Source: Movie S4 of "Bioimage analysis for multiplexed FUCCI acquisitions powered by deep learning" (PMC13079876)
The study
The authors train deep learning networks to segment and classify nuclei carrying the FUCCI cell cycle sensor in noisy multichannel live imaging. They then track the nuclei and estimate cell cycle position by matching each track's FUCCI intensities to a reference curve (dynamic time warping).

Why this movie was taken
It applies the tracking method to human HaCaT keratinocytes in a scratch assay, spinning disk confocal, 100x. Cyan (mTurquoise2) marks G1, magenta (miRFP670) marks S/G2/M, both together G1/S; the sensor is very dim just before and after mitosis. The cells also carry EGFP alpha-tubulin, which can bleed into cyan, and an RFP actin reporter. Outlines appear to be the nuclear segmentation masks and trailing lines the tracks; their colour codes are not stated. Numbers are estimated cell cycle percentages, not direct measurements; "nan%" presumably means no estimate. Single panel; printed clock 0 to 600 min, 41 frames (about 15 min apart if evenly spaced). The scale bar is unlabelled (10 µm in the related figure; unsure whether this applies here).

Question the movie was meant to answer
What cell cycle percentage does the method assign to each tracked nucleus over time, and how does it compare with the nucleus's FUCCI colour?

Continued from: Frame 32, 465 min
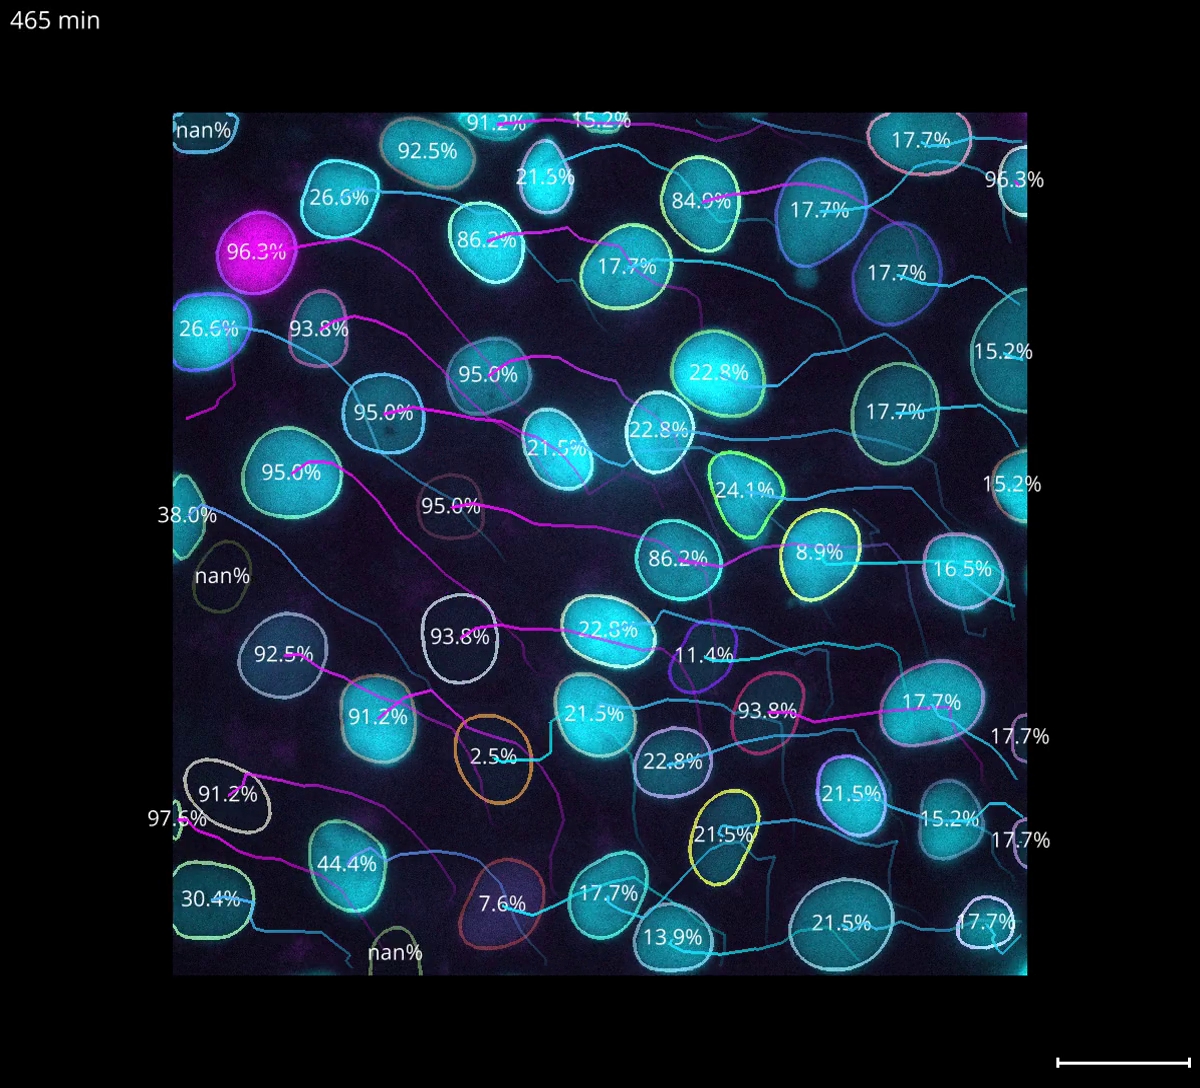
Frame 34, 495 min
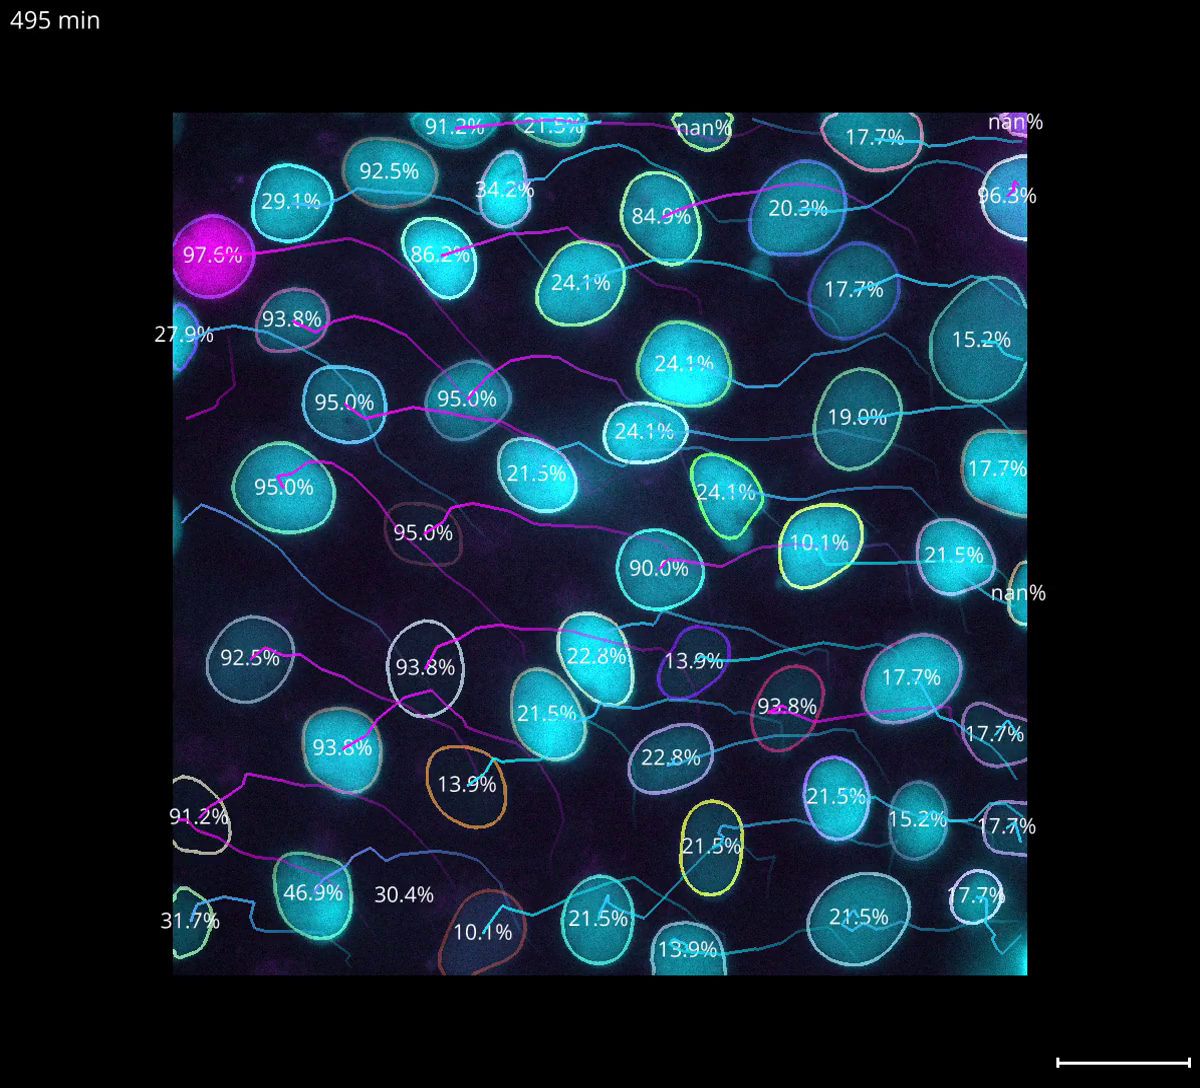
The keratinocyte sheet is shearing: the stream containing the miRFP670 leader moves about half a nuclear diameter, while a deeper patch on the other flank stalls, and two of its nuclei slip slightly backward. Where fast and slow cells meet, several nuclei change shape and swing their long axes within 30 min, probably because neighbours squeeze past and pull on one another.

No division is visible. The miRFP670 leader stays bright and smooth, so APC/C clearance and nuclear breakdown have not begun, and its estimate stalls at 97.6%. Its mTurquoise2, obvious at 0 min, has sunk to the level of its surroundings, so the cell has completed a slow loss of the G1 reporter and is now purely S/G2/M. Two-thirds of my 45 min window has passed, and the cell now touches the field edge, so the test may go unanswered.

At the rear corner, a nucleus entering view appears to carry both reporters, but a new miRFP670-bright neighbour could supply haze, as happened before. Its 96.3% label fits neither G1 nor G1/S. A nearly dark nucleus jumps from 3.8 to 13.9% without gaining reporter, probably a matching jump.

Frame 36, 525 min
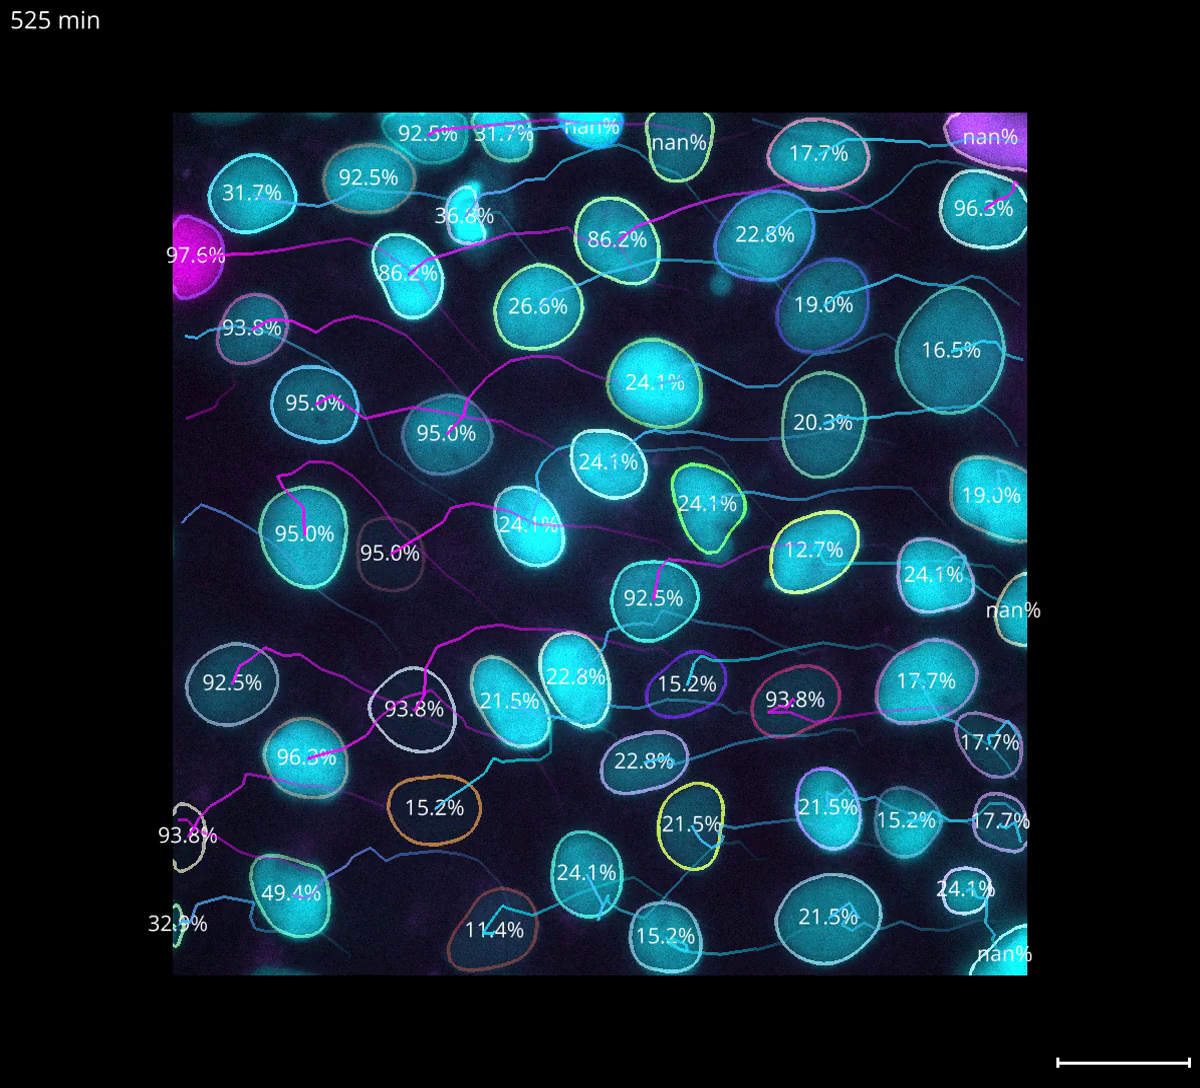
One G1-labelled keratinocyte behind the miRFP670 leader seems to be condensing: its mTurquoise2 nucleus shrinks and brightens into a crescent by 510 min, then is irregular with a diffuse halo. As in the similar case at 285 min, it had no preceding miRFP670, so death or extrusion fits better than mitosis, though EGFP-tubulin bleed-through from a rounding cell remains possible. Its estimate creeps from 34.2 to 36.8%, missing the change.

The sheet has slowed to about 0.4 of a diameter in 30 min. The former leader's side still moves mainly into the gap, while on the slower flank sideways slippage along the margin outweighs forward motion. One mTurquoise2 leader even turns slightly back, sliding about half a diameter, probably drawn by local tension or crowding.

The miRFP670 leader is still bright and smooth as it exits the field, so my 45 min division prediction failed; the estimate cannot time mitosis here. The 96.3% corner nucleus, now fully visible, shows mainly mTurquoise2, so its apparent overlap was haze. Its neighbour appears to carry both reporters, possibly G1/S.

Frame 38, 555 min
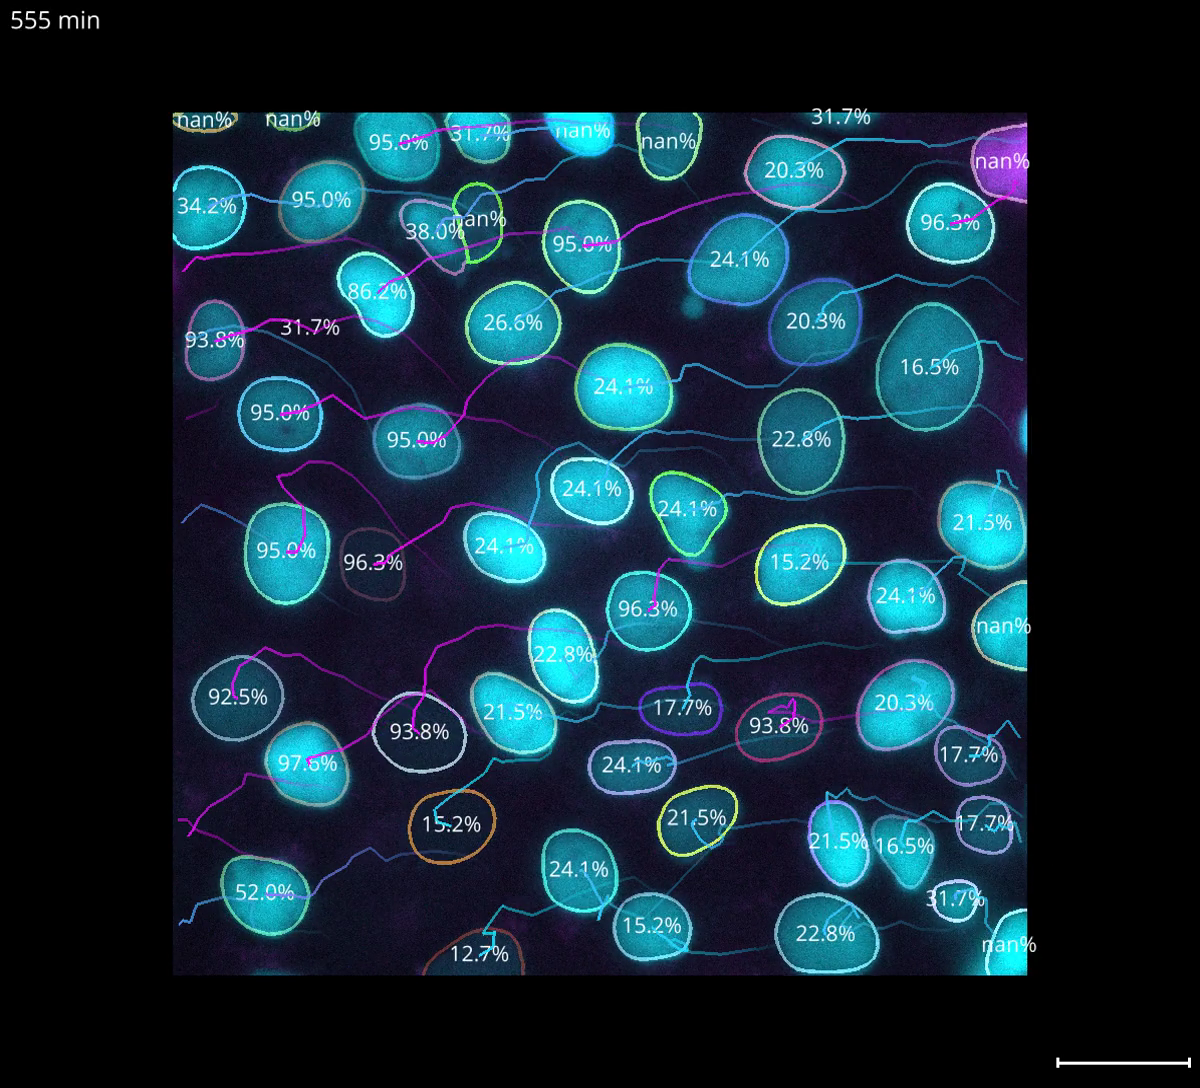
Where the condensed keratinocyte lay, two adjacent nuclei are outlined by 540 min and abut at 555 min. They are unlike newborn sisters: one is irregular and still clearly mTurquoise2-bearing, the other nearly dark, and no miRFP670 came before. The bright signal vanishes within one frame, which fits a dying or rounded cell leaving focus and exposing neighbours better than a division, though a division masked by EGFP-tubulin is not excluded. The track simply continues at 38.0% on one nucleus; the other reads "nan%".

The sheet still shears. Cells on the former miRFP670 leader's side gain about 0.3 to 0.6 of a nuclear diameter, while several on the other flank stall or slip back, probably under local tension. That leader stayed bright at 98.8% until it left view, so its division was never tested.

The rear-corner nucleus still carries both reporters, with a little less mTurquoise2 than at 525 min, modestly supporting G1/S or early S. A 31.7% label marks no visible nucleus, and an mTurquoise2 nucleus jumps from 86.2 to 95.0% without reporter change, so both are probably errors.

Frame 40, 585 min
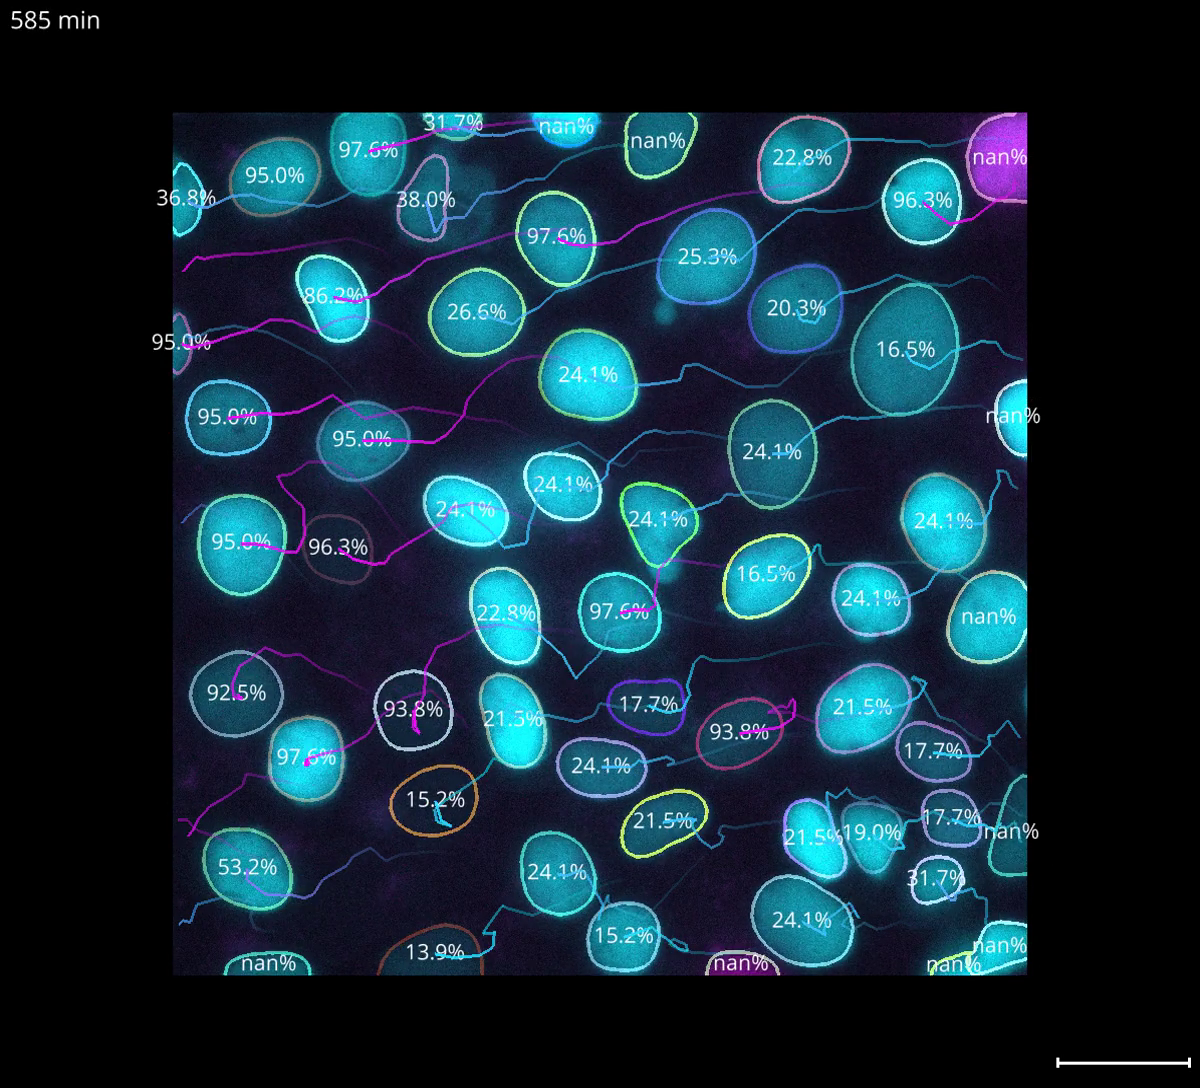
The keratinocyte sheet is still flowing in uneven streams, but the stalled region has moved. Deep cells on the slower flank advance again by about a quarter to half a nuclear diameter, while a few cells nearer the front on that flank barely move. Between the streams, one mTurquoise2 nucleus moves almost a full diameter and its neighbour straightens and elongates, probably as cells squeeze past and local tension changes.

At the site of the condensed cell, one outline disappears by 570 min, and a round, diffuse, cell-sized patch of signal lies beside and partly over a narrow nucleus. No matched pair separates, so a dying or rounded cell above focus fits best, though a daughter leaving focus remains possible.

The rear-corner nucleus, now more in view, is dominated by miRFP670, which has risen slightly while its weaker mTurquoise2 has declined, so entry into S phase looks likely, though cropping and its short track limit this. Another miRFP670-bearing nucleus enters at the field edge. Four mTurquoise2 nuclei read 97.6%, near division, contradicting their G1 reporter state.

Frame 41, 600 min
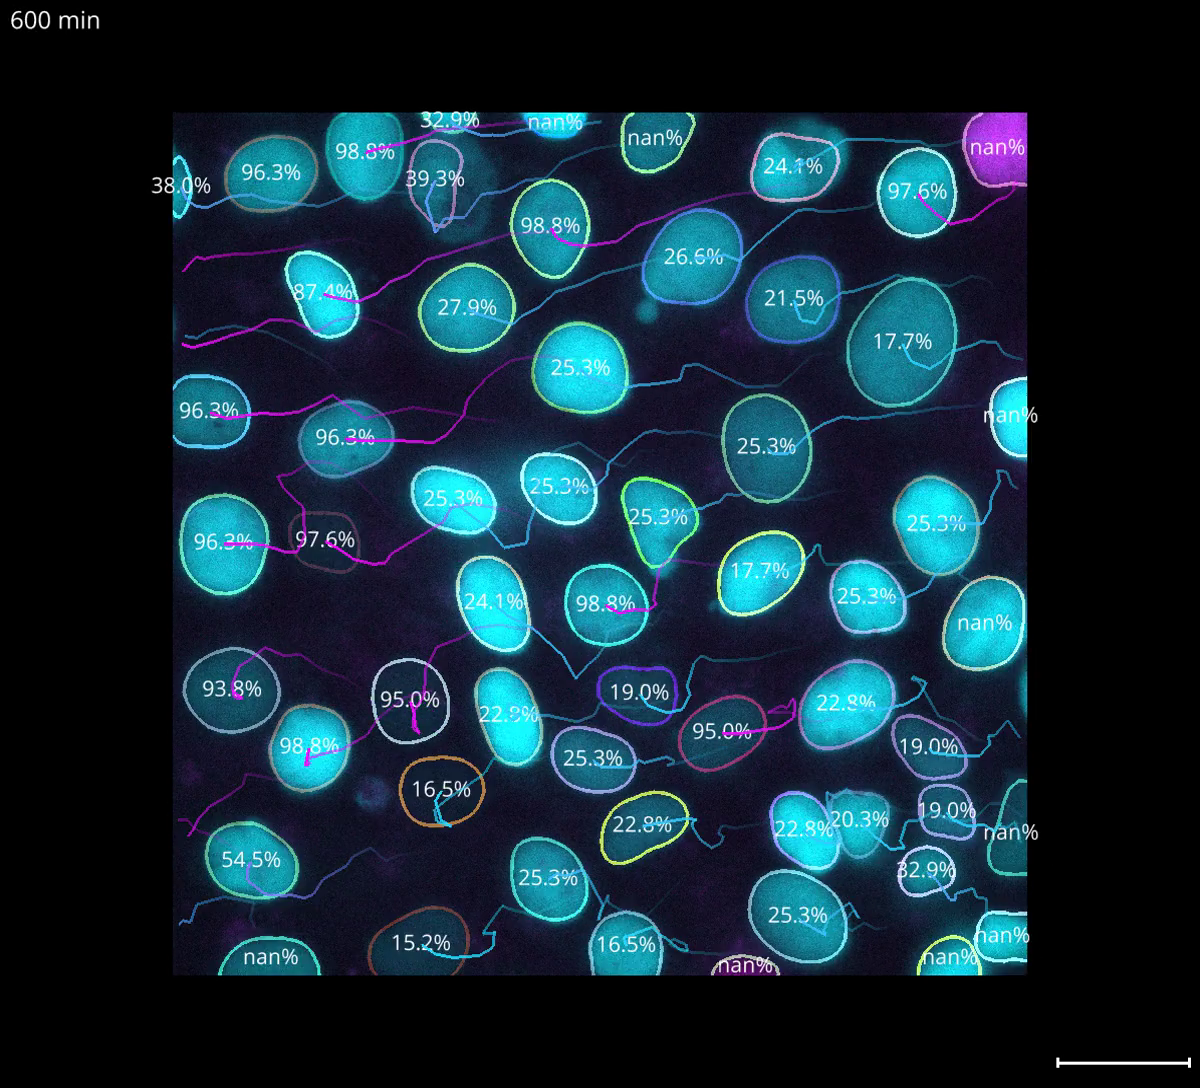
The keratinocyte sheet ends the movie still crawling in uneven streams. Cells near the former miRFP670 leader's path gain about 0.1 to 0.25 of a nuclear diameter in 15 min, while a patch on the slower flank barely moves. Nuclei now span the whole field, most carrying mTurquoise2. With only two probable divisions inside the field, migration of mainly G1 cells explains most of the filling seen here.

Well behind the front, one already tapered mTurquoise2 nucleus is more irregular, with diffuse signal beside it. This could be early condensation, as in the two earlier cases, or a cell overlapping it above focus; one frame cannot decide. The narrow nucleus at the condensed cell's site widens slightly but gains no visible sister. A faint, diffuse spot with some miRFP670 appears on the slower flank, possibly debris or an out-of-focus cell.

Almost every readable estimate rises about 1.2 to 1.3%, whatever its reporter state, although most labels stood still between earlier frames. So uniform a step in the last frame probably comes from how tracks end on the reference curve, and mTurquoise2 nuclei reaching 98.8% are not shown to be nearing mitosis.

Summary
HaCaT keratinocytes close a scratch by crawling collectively while the cell cycle runs alongside. Phase-specific protein destruction leaves mTurquoise2 in G1 and miRFP670 in S/G2/M. At 0 min all nuclei lay along one margin, in mixed reporter states; by 600 min nuclei spanned the field, most carrying mTurquoise2. Leaders and followers took turns moving faster. From about 465 min, streams of different speed sheared past one another, probably because junctions transmit local tension. One opposing-margin nucleus did not advance steadily and left by 405 min, so convergence of two fronts was not shown. Two divisions are probable, at about 15–75 and 240–285 min: miRFP670 signal vanished and two small nuclei appeared, then gained mTurquoise2 in parallel, as sisters entering G1 would. HT1080 cells in the same study show this sequence at clear divisions. The miRFP670 leader began with clear mTurquoise2, lost it over about 8 h and left undivided around 525–540 min, so it probably advanced from G1/S or early S through S/G2. Migration still explains most of the filling.

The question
Partly answered. The method gives values from 0 to 98.8%. About two-thirds of frame-to-frame steps are zero and about a third are 1.3%, with a few jumps. Some values fit: many mTurquoise2 nuclei read 1–30%, and the miRFP670 leader rises from 87.4% (240 min) to 97.6% (495 min). Others conflict: 83.6% spans opposite states at 0 min, an miRFP670 nucleus reads 7.6% at 375 min, and ten mTurquoise2 nuclei read 95–98.8% at 600 min. The probable sisters are the sharpest test, and the method fails it. One pair with nearly equal mTurquoise2 ends at 95.0 and 19.0%, the other at about 95–96%, all while G1-like. If whole tracks are matched at once, unsplit or short tracks may shape these labels, but that is a guess. The movie shows agreement or conflict with reporter state, not timing accuracy.

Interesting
1. Three nuclei lost miRFP670 over several hours and gained mTurquoise2 without dividing or halving (88.7 to 93.8%, 84.9 to 95.0% and 7.6 to 15.2%). The losses were most evident at different times, so uniform bleaching alone fits poorly. In HT1080 divisions miRFP670 disappears within about 30 min. Premature APC/C activation with skipped mitosis is possible; human epidermal keratinocytes are known to become polyploid (PMC3004957). A division missed above focus or a track swap is not excluded. Moderate confidence. Test with a DNA label, ploidy measurement and an unchanging miRFP670 control.

2. No tracked G1 nucleus switched fully from mTurquoise2 to miRFP670. The leader lost mTurquoise2 while miRFP670 stayed near the display ceiling, and a rear-corner nucleus shifted slightly the same way after 525 min. The leader took about 8 h, whereas an HT1080 nucleus lost mTurquoise2 in about 2.5 h. Slow S entry, prolonged G1 during migration or light stress could contribute, but 10 h and short tracks limit this. Low to moderate confidence. Test with EdU in wounded and intact sheets, with and without illumination.

3. Two nuclei became bright and irregular (270–285 and 510–525 min), then the bright signal vanished, leaving diffuse signal near each site that persisted to the end. That favours a dying, extruded or rounded cell above focus over division. The change is fairly certain, its cause is not. Test with z-stacks, a caspase reporter and a histone marker.

